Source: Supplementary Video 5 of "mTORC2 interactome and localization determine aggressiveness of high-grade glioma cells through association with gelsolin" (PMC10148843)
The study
The authors work with cultured human glioma cell lines. They change the activity of mTORC2, a kinase complex that contains the protein RICTOR, using serum, drugs or siRNA, and study cell migration, the cytoskeleton and the proteins bound to the complex.

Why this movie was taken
It is part of the live imaging of the cytoskeleton. U87MG glioblastoma cells were labelled with SiR-Tubulin (200 nM, 3 h), a docetaxel-based dye that binds microtubules. Top row: control cells (called "activated", i.e. serum-stimulated, in the caption). Bottom row: cells given RICTOR siRNA, transfected 24 h before imaging began. From left to right, the columns appear to be differential interference contrast (DIC), the SiR-Tubulin signal (cyan) and the merge; the frames do not label the columns. Confocal microscope (LSM800). The printed clock runs from 0 to about 23 h 46 min over 81 frames, roughly 18 min apart (the methods say 15 min). No scale bar is visible.

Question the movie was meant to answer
Do the microtubule network and the shape and behaviour of the cells differ between control and RICTOR siRNA cells over about a day?

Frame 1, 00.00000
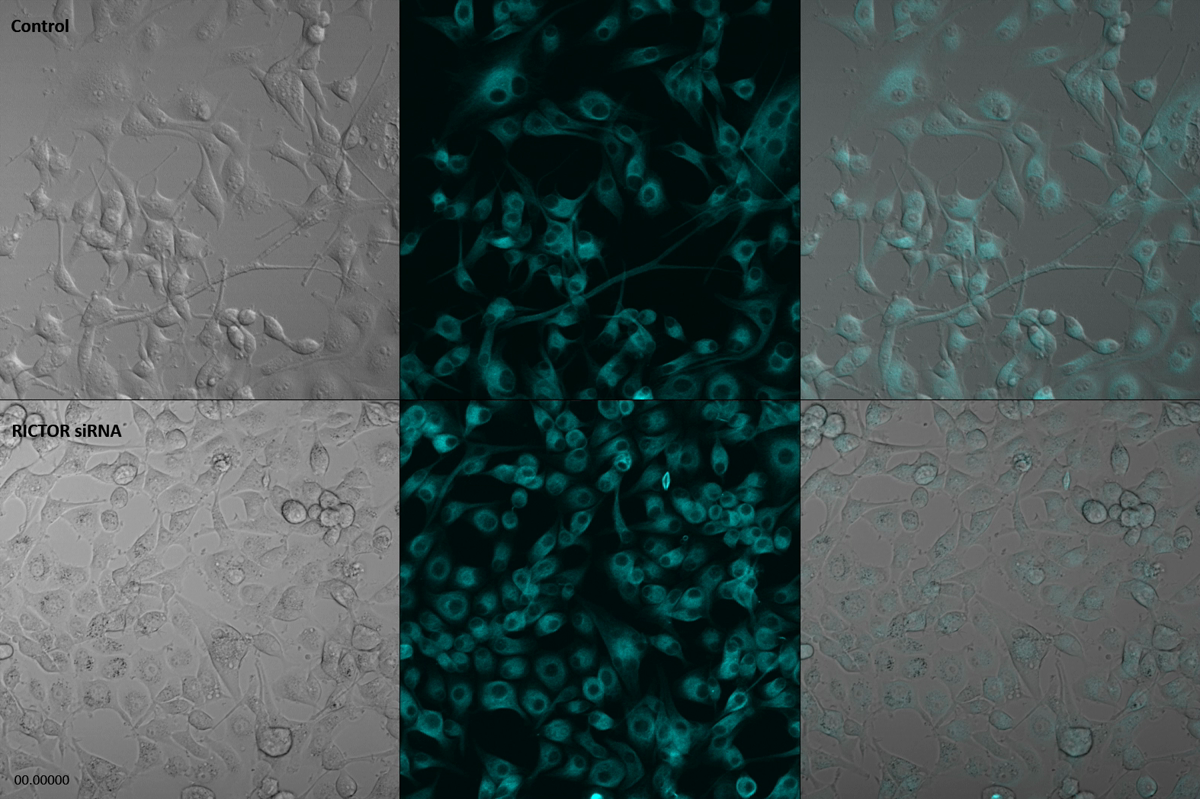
U87MG glioblastoma cells crawl by coupling actin-driven protrusion and adhesion to a microtubule array that radiates from near the nucleus, carries cargo and holds long processes open. In other work, mTORC2, which needs RICTOR, phosphorylates AKT, PKC and SGK and so influences actin, adhesion and survival; its effect on microtubules is less direct. The experiment asks whether losing RICTOR alters that array, and with it cell shape and movement.

Control cells are already polarized. Many are spindle-shaped or branched, and SiR-Tubulin follows their tapering processes, including very long ones that link distant cell groups. In the RICTOR siRNA culture, most cells are compact, rounded or polygonal with short extensions, though some spindle cells remain. Tubulin forms a perinuclear ring or cap around a dark nucleus, so these cells still have an interphase network; single microtubules are not resolved.

Because transfection came 24 h earlier, this is not an untreated baseline, and RICTOR has probably begun to fall. The shape difference could reflect that, but the siRNA field is also much more crowded, which alone limits spreading. Its clumps of round, raised cells could be dividing, poorly attached or dying. SiR-Tubulin itself can stabilize microtubules and slow mitosis, a caveat for both cultures.

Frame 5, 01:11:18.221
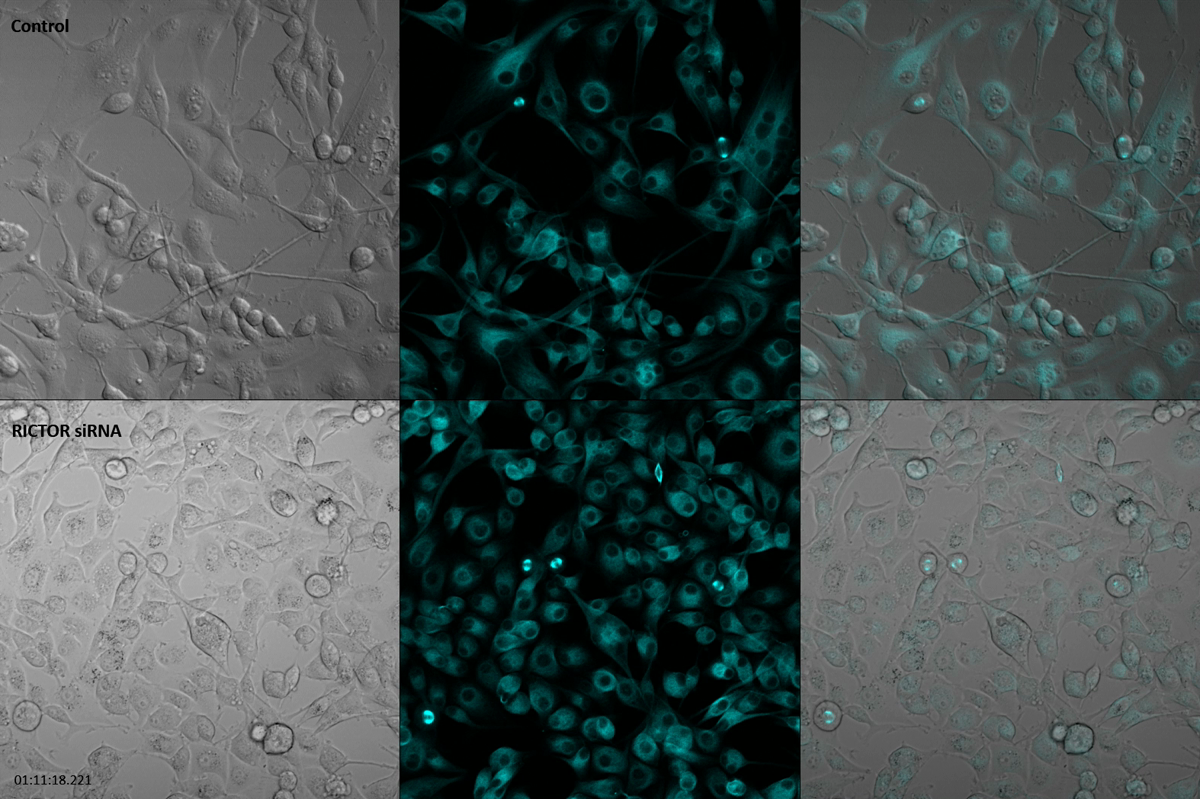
Cells in both cultures are now dividing, dismantling their interphase arrays and rebuilding the tubulin as spindles. Spindles pack microtubules densely, so SiR-Tubulin becomes intensely bright in rounded cells. In the RICTOR siRNA culture, two neighbouring cells go from compact bright spots to bipolar spindles in about 36 min, with a dark band between the half-spindles where the chromosomes probably align. Their near-synchrony suggests sister cells. Another siRNA cell separates its spindle halves and then loses the mitotic signal. A control cell goes from a bipolar spindle to a bar capped at each end, probably the central spindle, and then to paired daughters in about 36 min. Reduced RICTOR has therefore not blocked spindle assembly, and the dye is not causing a general mitotic arrest. The fields differ too much in density to compare division rates.

Within the first 18 min, the raised siRNA clump breaks up. Part of it shrinks into a granular mass that becomes a rough, bleb-like sphere by about 53 min, while other cells of the clump flatten beside it. Tubulin still forms perinuclear rings there, so contraction with blebbing is as likely as death, and no cause is shown. Control interphase cells keep remodelling their tubulin-rich processes, and many remain elongated, while most siRNA cells stay compact.

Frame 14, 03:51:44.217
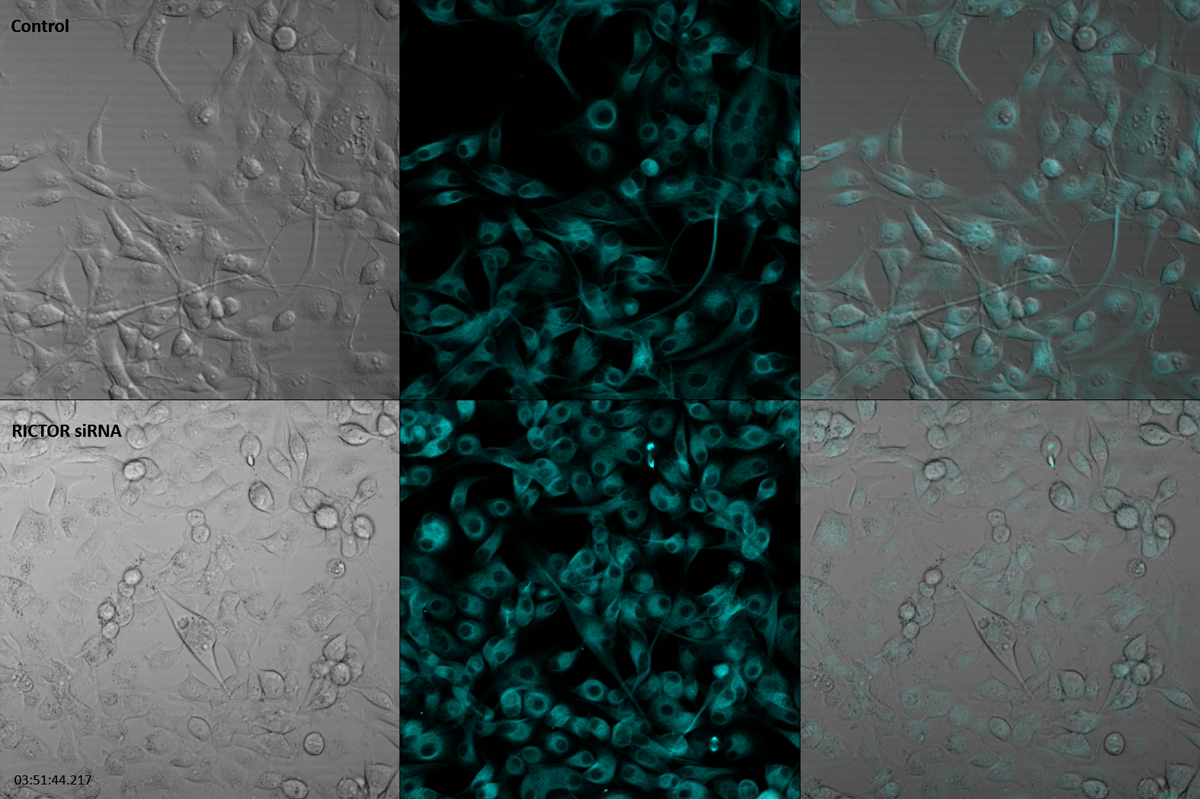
Control cells are now visibly rearranging by migration: they have vacated much of the space beside the upper group while the multinucleated giant cell nearby barely moves, so this is not field drift. A process that appears to start at the base of the giant cell has thickened into a curved, tubulin-rich strand, probably bundled microtubules that let it persist while neighbours relocate. The very long branched process beside it thins out meanwhile.

In the RICTOR siRNA culture, division continues to completion. By 01:29 each of the earlier paired spindles has become a tubulin dumbbell, probably central-spindle microtubules squeezed by the furrow, and by 01:46 only thin threads between small daughters remain. A second adjacent pair then forms, and within one interval only a row of small round cells remains, probably their daughters before respreading. A control spindle also resolves into paired cells within one interval, so mitotic exit looks similarly quick, though few cells are traceable.

Most siRNA cells stay compact, but one large polygonal cell has stretched into a spindle with long tapered ends, so elongation is still possible. A small lens-shaped body, bright since the first frame, changes little and is thin and refractile in DIC, so it is probably a cell remnant or debris. The bright spot now beside it belongs to a neighbouring cell that has rounded up, probably for mitosis.

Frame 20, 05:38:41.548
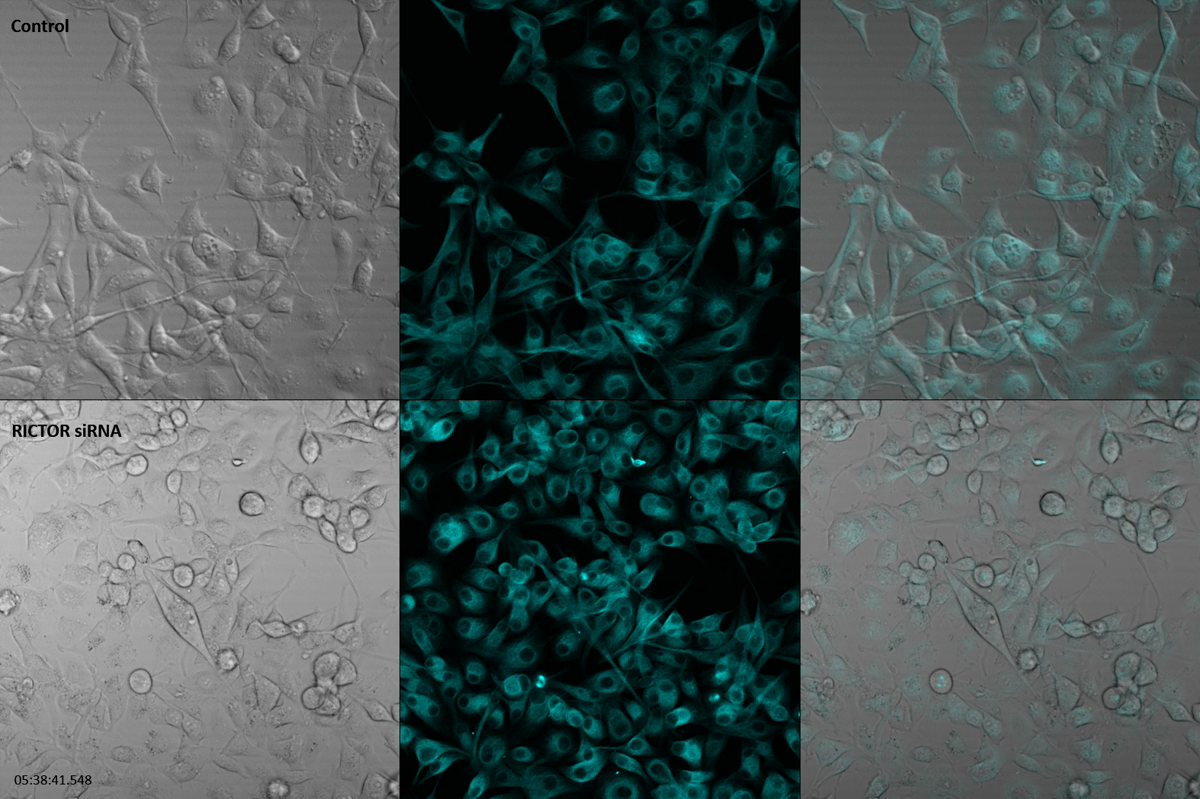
Cells in the RICTOR siRNA culture are now reorganizing collectively. They clear a gap that opens mostly within the first 36 min and then widens more slowly, while neighbours gather into denser clusters. Several cells at its margin extend tapered, tubulin-rich processes, so treated cells can still move and polarize. This fits the idea that crowding contributes to their compact shape. Pulling by neighbours, migration or local loss of adhesion could each have opened the gap.

siRNA cells keep dividing. One bipolar spindle persists for about 36 min and then disappears, and another cell goes from a compact bright spot to two half-spindles within one interval. The rounded cell beside the lens-shaped body shows two half-spindles and loses its bright signal by 04:45, while the body itself remains a thin, refractile shard.

Control cells elongate into long, nearly parallel spindles at the edge of the open space. Their curved strand straightens and broadens, probably under tension as attached cells move, and a round control cell becomes a doublet, probably by division.

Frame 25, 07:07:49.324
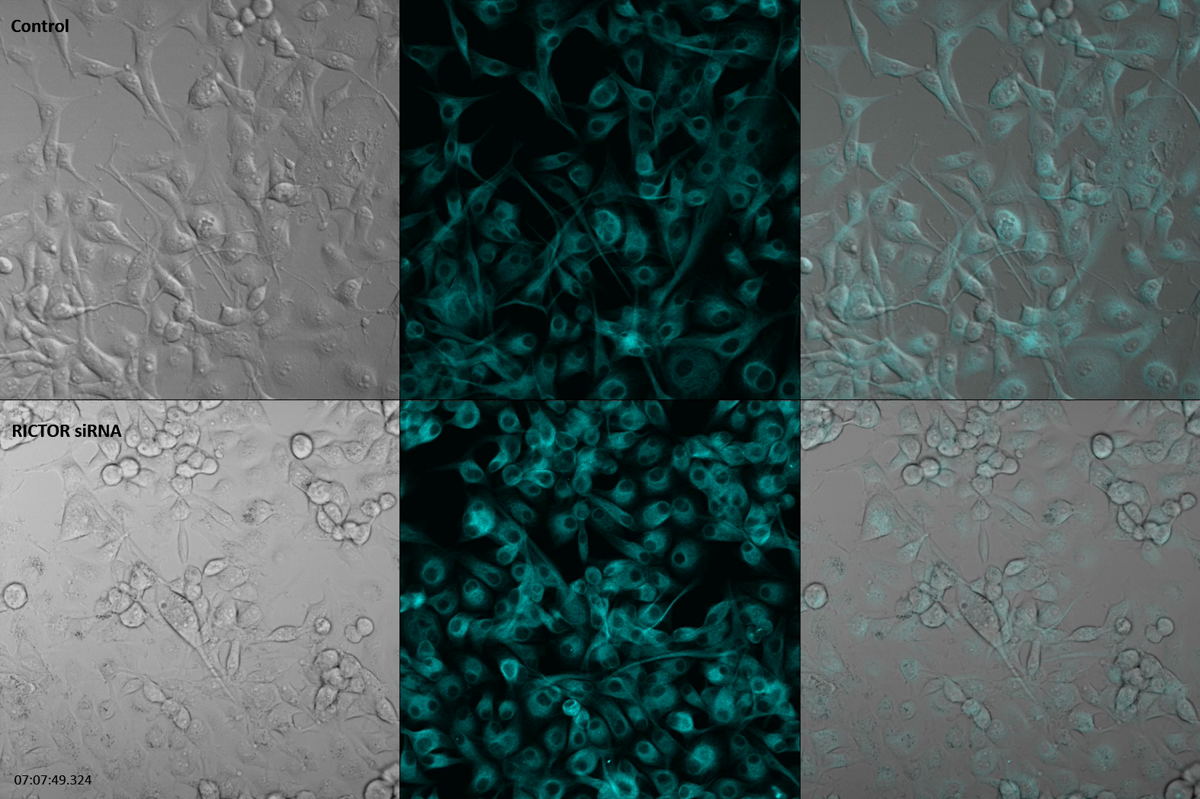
Both cultures are completing another round of divisions. In control, a rounded cell goes from a compact tubulin spot to two half-spindles to a doublet in about 36 min, and other rounded cells now form a short chain near the upper edge. In the RICTOR siRNA culture, two cells each become doublets within one interval of showing a bright spindle signal. Another spindle stays visible for about 36 min, its halves move apart at 06:49, and a doublet sits there now. By now almost all the bright mitotic signal is gone, as expected when spindles disassemble. Spindle function thus still looks intact at this knockdown level, which the frames do not show.

The siRNA gap shrinks by about a third as cells move in, while another cell-free space remains open across the field, so the monolayer is redistributing rather than steadily detaching. Bordering cells keep long tubulin-rich processes, though most others stay compact. The lens-shaped body disappears after 06:14, consistent with loose debris.

Control cells extend back into vacated space. Their thick strand becomes fainter and broadens where it meets the giant cell, perhaps as its bundles spread apart or leave focus.

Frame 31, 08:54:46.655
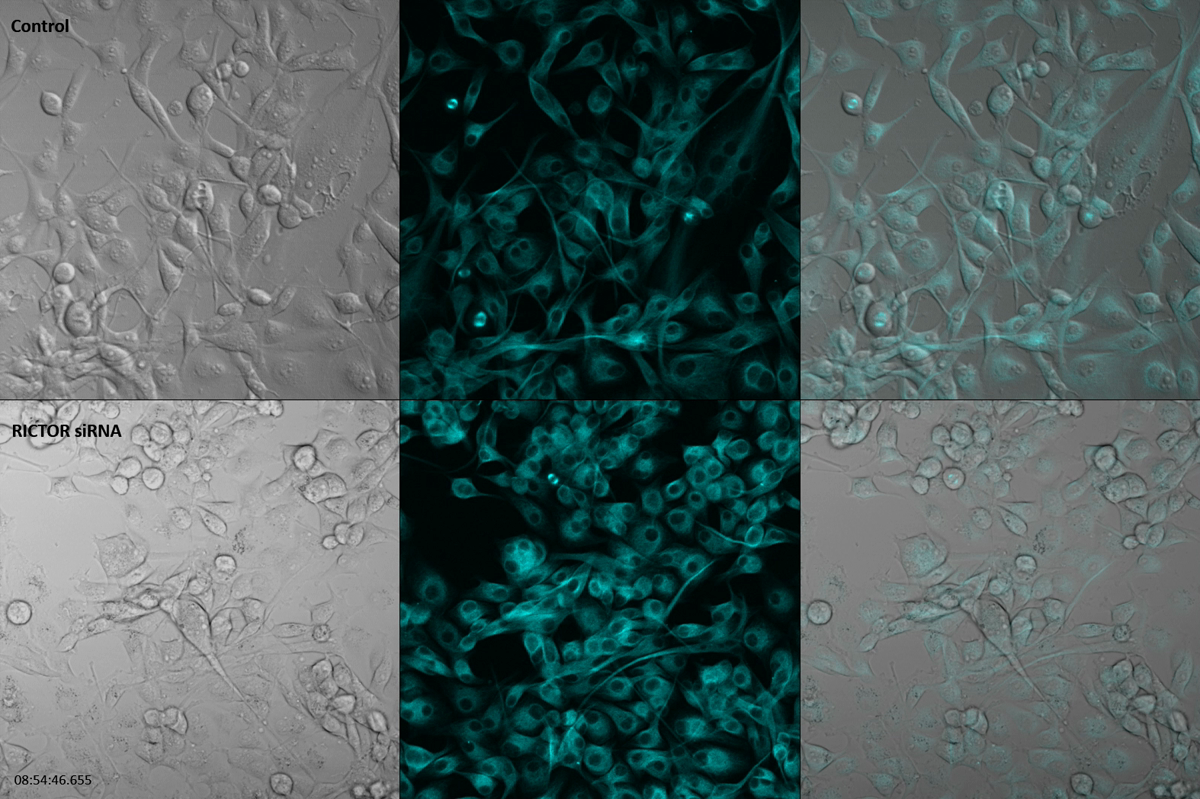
Both cultures enter another round of mitosis, and one RICTOR siRNA cell shows most of its division. Its tubulin goes from a compact bright spot to two separate bright masses, then to a bar capped at each end, and is no longer bright by about 54 min. The bar is probably the central spindle, antiparallel microtubules that help position the cleavage furrow, so late mitosis also proceeds with RICTOR siRNA. Another siRNA cell now shows paired half-spindles. Several control cells have rounded up and gained bright spindles within about 36 min, one with a clear chromosome-like dark band.

The siRNA cells leave a larger cell-free space, bordered by a big cell with several dark, nucleus-like areas, suggesting failed cytokinesis or fusion. Since control also has a giant cell, RICTOR loss need not be the cause. Below it, cells align long processes into a band.

In control, tubulin spreads in a broad fan through the giant-cell region and runs on into the fading strand, which supports the strand being a process of that cell.

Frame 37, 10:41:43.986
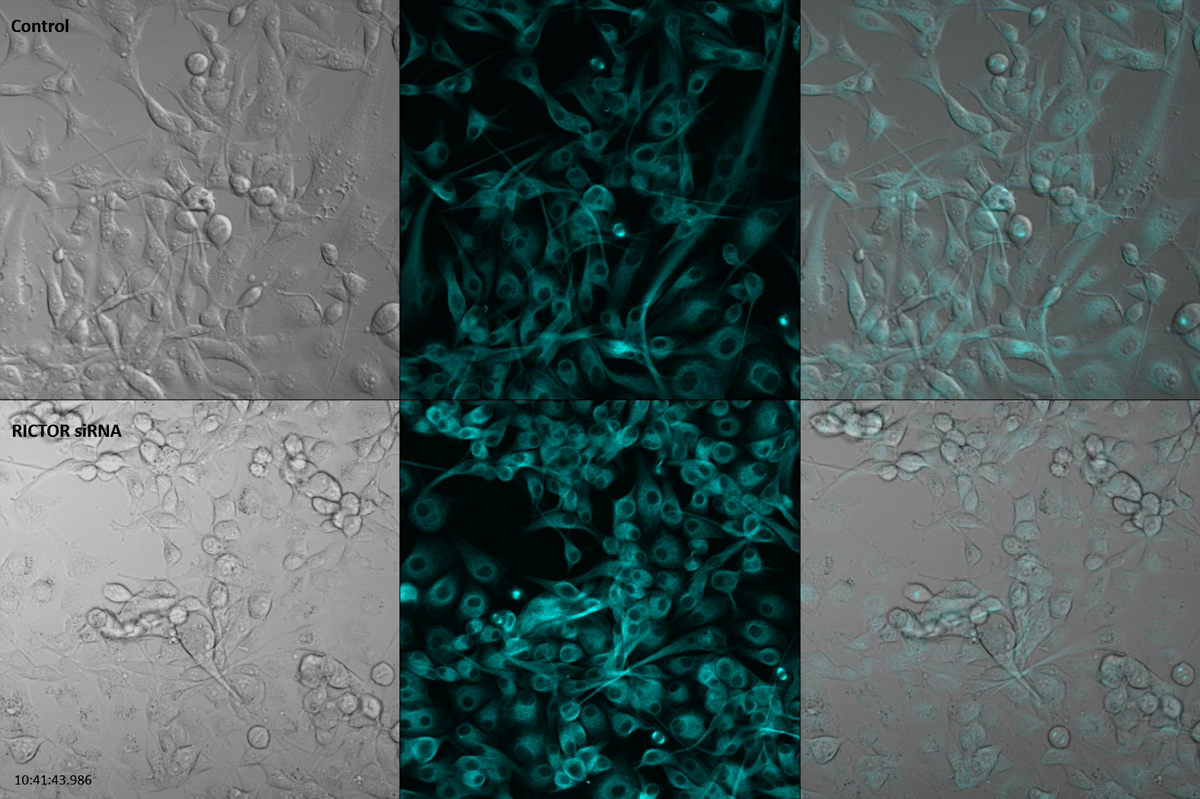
RICTOR siRNA cells are contracting into a denser, tethered cluster while continuing to divide. The big multinucleated-looking cell at the gap margin loses its spread shape within about 54 min and merges into a raised mass, enlarging the space above it. Meanwhile the aligned processes below become a fan of tubulin-rich bundles meeting at one focus, and cells form a column toward the upper group. Actomyosin pulling, with weakened adhesion at the margin, could explain this, but neither is labelled here. A smaller gap below the cluster fills in, so cells are still redistributing.

Bright spindles appear at several sites in this culture. Two near the gap lose their mitotic signal within about 36 min, while others are bright now, arguing further against a general mitotic block.

In control, the earlier spindles resolve, one rounded cell becoming a doublet within about 36 min. Neighbouring cells stretch into long, parallel spindles. The giant-cell fan now continues into a thick curved strand reaching the lower cells, suggesting it remains a mechanically connected process.

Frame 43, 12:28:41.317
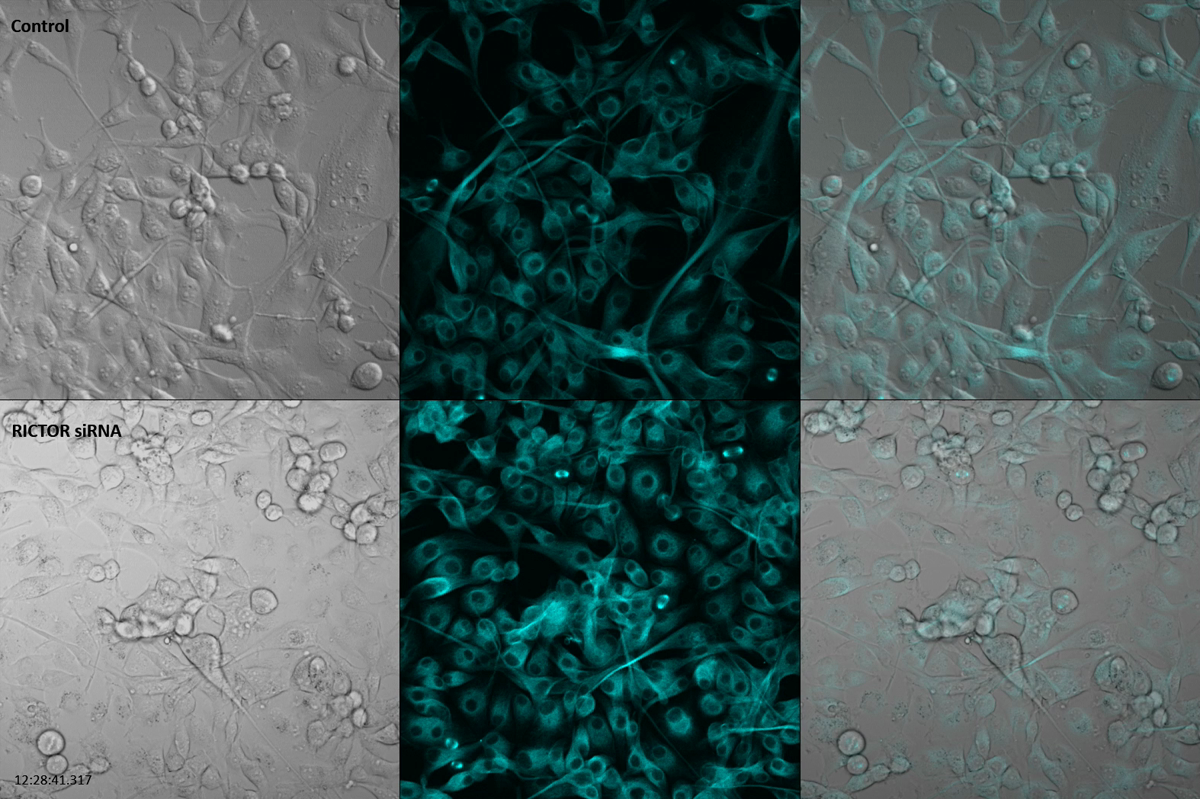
The RICTOR siRNA cells are now closing the large gap beside the tethered cluster. Tapered cells move in from its borders, with most of the closure between about 11:17 and 11:53, and the column leading to the upper group disperses. Spreading and migration therefore remain possible at this knockdown level, and the earlier opening was not permanent loss of adhesion. The raised cluster persists, while the fan of processes narrows into a long, bright tubulin bundle, probably carrying tension.

One siRNA cell at the gap margin can be followed through mitosis: a compact spindle becomes two half-spindles, these separate by 11:35, and dim paired daughters appear by 11:53. Another goes from a bright spot to widely separated half-spindles within one interval.

Control cells instead retract from a central space, leaving an arched border with a row of rounded cells. Their giant-cell strand sharpens into a thick bundle, and long processes align at the opposite side. Since control also opens gaps, gap formation alone cannot be attributed to RICTOR loss.

